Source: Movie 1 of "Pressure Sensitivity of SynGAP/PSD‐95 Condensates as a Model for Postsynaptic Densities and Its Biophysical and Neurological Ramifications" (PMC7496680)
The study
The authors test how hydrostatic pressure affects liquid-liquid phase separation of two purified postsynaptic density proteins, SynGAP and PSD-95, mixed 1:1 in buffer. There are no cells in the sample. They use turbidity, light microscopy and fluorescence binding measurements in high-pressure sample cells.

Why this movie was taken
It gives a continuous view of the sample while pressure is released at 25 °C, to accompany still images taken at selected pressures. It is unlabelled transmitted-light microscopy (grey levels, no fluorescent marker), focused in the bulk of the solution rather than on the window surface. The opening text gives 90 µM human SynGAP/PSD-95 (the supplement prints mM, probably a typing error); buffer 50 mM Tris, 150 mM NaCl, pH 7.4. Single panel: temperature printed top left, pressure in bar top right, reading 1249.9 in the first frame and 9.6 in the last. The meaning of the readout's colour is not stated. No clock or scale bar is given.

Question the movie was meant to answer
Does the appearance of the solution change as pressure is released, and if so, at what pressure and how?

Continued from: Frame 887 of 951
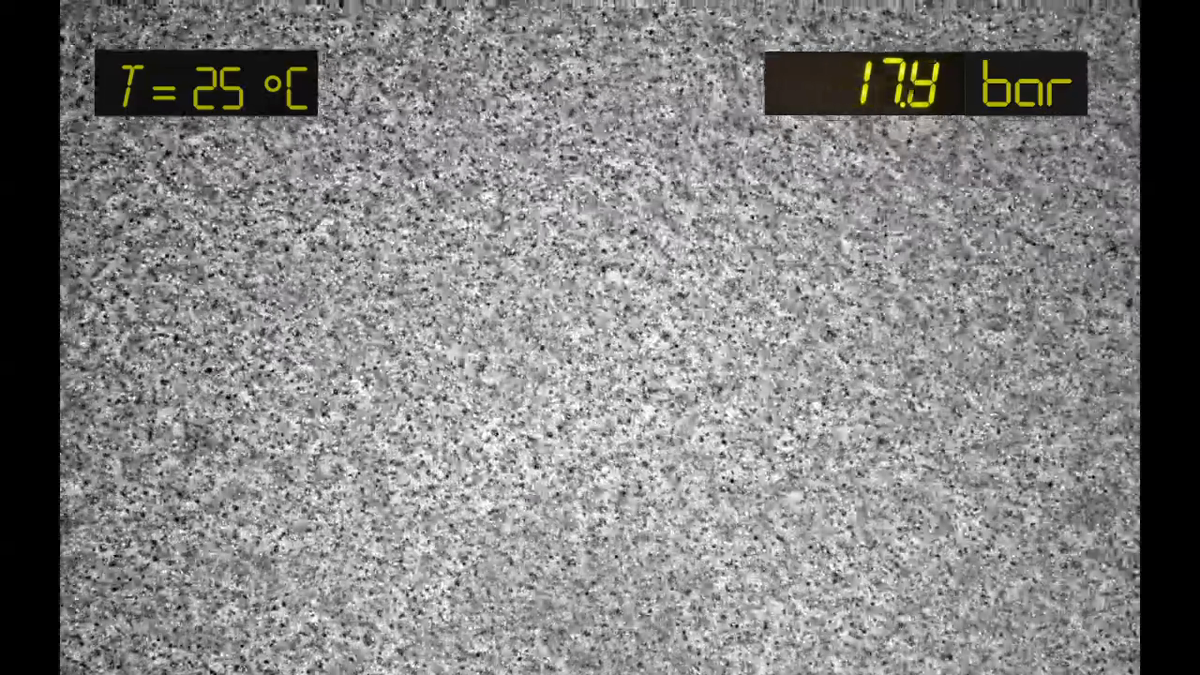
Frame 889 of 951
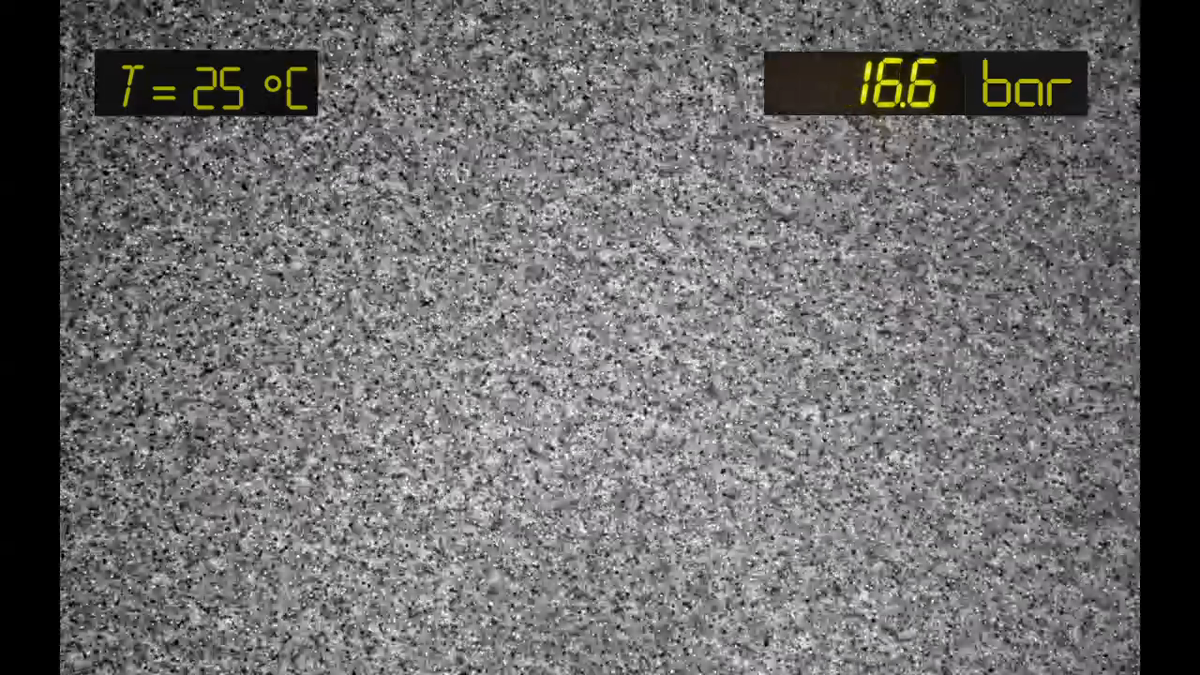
SynGAP and PSD-95 remain phase-separated through this 1.2 bar release, with no clear further condensation, while the droplets are still being carried by flow. The whole pattern shifts together by about four apparent droplet widths, continuing the direction it had taken by 17.8 bar, and a fixed speck again stays behind. The solution darkens abruptly across the whole field by 16.6 bar, but the droplet population does not become visibly denser or larger. So small a pressure drop should barely shift the balance between dilute and condensed protein, so a lamp or exposure change is again the likeliest cause.

Many small bright points and some dark ones stand out more crisply than at 17.8 bar, although smeared patches remain between them. Droplets regaining some definition this quickly, without visible nucleation or growth, supports the view that they had not dissolved, though the darker background also helps the bright points show. Only some points can be matched even after allowing for the shared shift, because droplets also move in depth or are redrawn by compression, so this interval gives no reliable evidence about fusion.

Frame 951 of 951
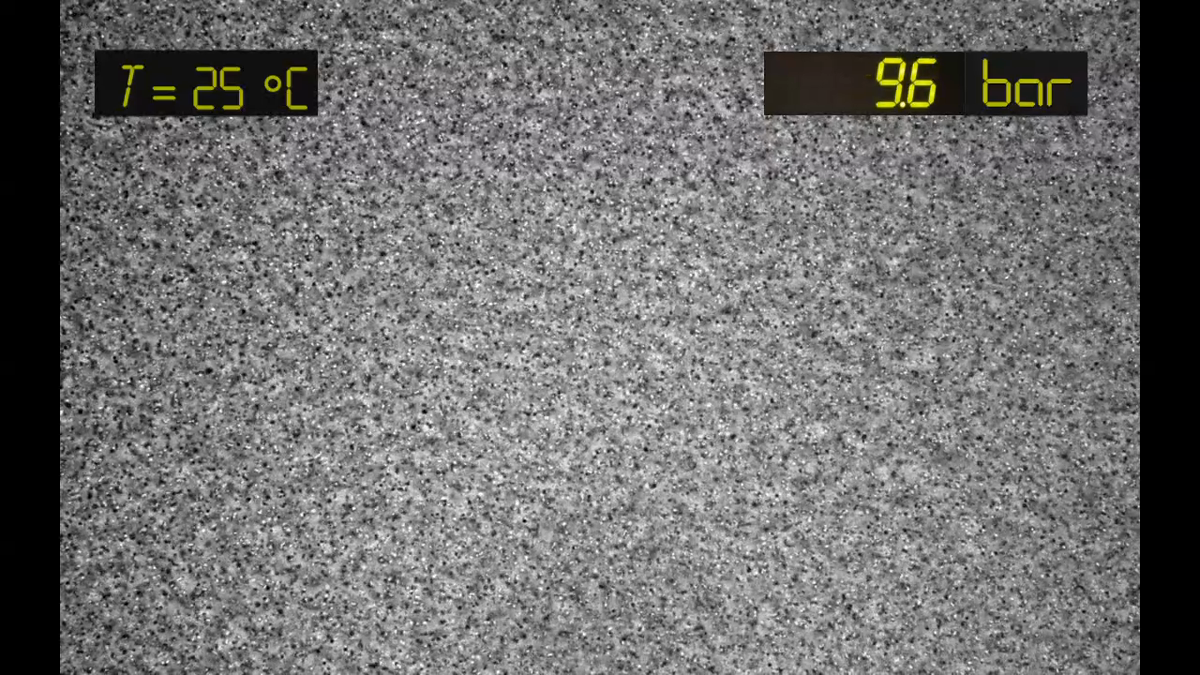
SynGAP and PSD-95 end the release phase-separated: at 9.6 bar, close to ambient pressure, droplets still crowd the whole bulk. The flow dies away between 16.6 and 10.5 bar, and the smeared patches fill in with crisp dark and bright points as it slows; afterwards the population only creeps along together. Sharp droplets return without a new round of nucleation, which supports the view that motion and compression had blurred them, not remixing. Being stirred left the droplets about as wide as before, so it did not drive obvious coalescence. Pressure is now levelling off, so the balance between dilute and condensed protein should hardly shift. No growth or fusion is resolved, and the droplets show no clear sign of settling out of focus.

Across the movie, the mixture stays clear from about 1250 to 500 bar, turns faintly cloudy by about 430 bar, shows distinct multiplying bodies from near 410 to 400 bar, and is unmistakably separated by 267 bar. That direction implies that the dispersed state, with its water, occupies less volume. A one-way release cannot separate the equilibrium boundary from delayed nucleation, and points this small leave liquid behaviour likely but unproven here.

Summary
SynGAP trimers and PSD-95 bind through several sites at once (known from other work), so they can crosslink into a protein-rich phase that separates from dilute solution; PSD-95's PDZ3 domain alone is not enough and needs its SH3-GK neighbours [PMC9490041]. Pressure favours whichever state, water included, takes up less volume. Here that appears to be the dispersed state. From 1249.9 bar (frame 1) to about 500 bar (frame 291), the proteins stay largely mixed; the early brightness swings were lighting or camera changes. A faint, slowly shifting cloudiness then builds to 431.0 bar (frame 401). Distinct tiny bodies multiply throughout the solution from about 410 to 400 bar (frames 421 to 435), pepper it by 338.1 bar (frame 535) and are unmistakable by 267.2 bar (frame 613). They then enlarge only slightly, probably by taking up protein, and persist to 9.6 bar (frame 951). Just below 22.7 bar (after frame 877) a passing flow carries the whole population past the window without dissolving or visibly merging it. Fusion is never resolved, so liquid droplets are likely but unproven. With no clock, the pressure readout and frame number are the only time guides.

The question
Yes, the solution changes from clear to crowded with fine dark and bright bodies, which are probably protein-rich droplets. The movie answers "whether" clearly: compare frame 1 with frames 613 and 951. It answers "at what pressure" partly. Distinct bodies begin near 410 to 400 bar (frames 421 to 435), and the cloudiness before them (frames 321 to 401) may mark earlier, unresolved condensation. A softer look near 385 bar (frame 462) is a whole-image loss of contrast that the fixed specks share, not remixing. It answers "how" partly: bodies appear almost everywhere at once, then build up gradually. Release in one direction cannot separate the equilibrium boundary from delayed nucleation, so the true boundary could lie higher. In another protein, γD-crystallin, droplets form within seconds of a pressure change [PMC7566631], but whether that holds here is unknown. Overall brightness is an unreliable guide.

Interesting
Condensate builds over more than 100 bar (frames 421 to 613) rather than at one threshold. Pressure may tune how much protein condenses, perhaps by changing the dilute-phase concentration. I am fairly sure of the gradual build-up, less of its cause. Holding pressure at several steps, measuring dilute-phase protein, then recompressing would separate equilibrium from slow kinetics.

The bodies stay tiny and crowded, without resolved fusion or obvious settling (frames 703 to 951). Their apparent width grows by only about a tenth, and it does not jump even when flow stirs them (frames 879 to 913). Slow coalescence, high viscosity or gel-like ageing could explain this, as could too little elapsed time. Confidence is low at this resolution. Higher magnification with a clock, plus fluorescence recovery under pressure, would test it.

The suspended rod drifts and turns without visible condensate gathering around it (frames 401 to 535), so its surface may be a poor nucleator, favouring nucleation in the bulk. Confidence is low: one object of unknown composition. Adding beads with PSD-95-coated or inert surfaces would show whether surfaces shift the onset pressure.

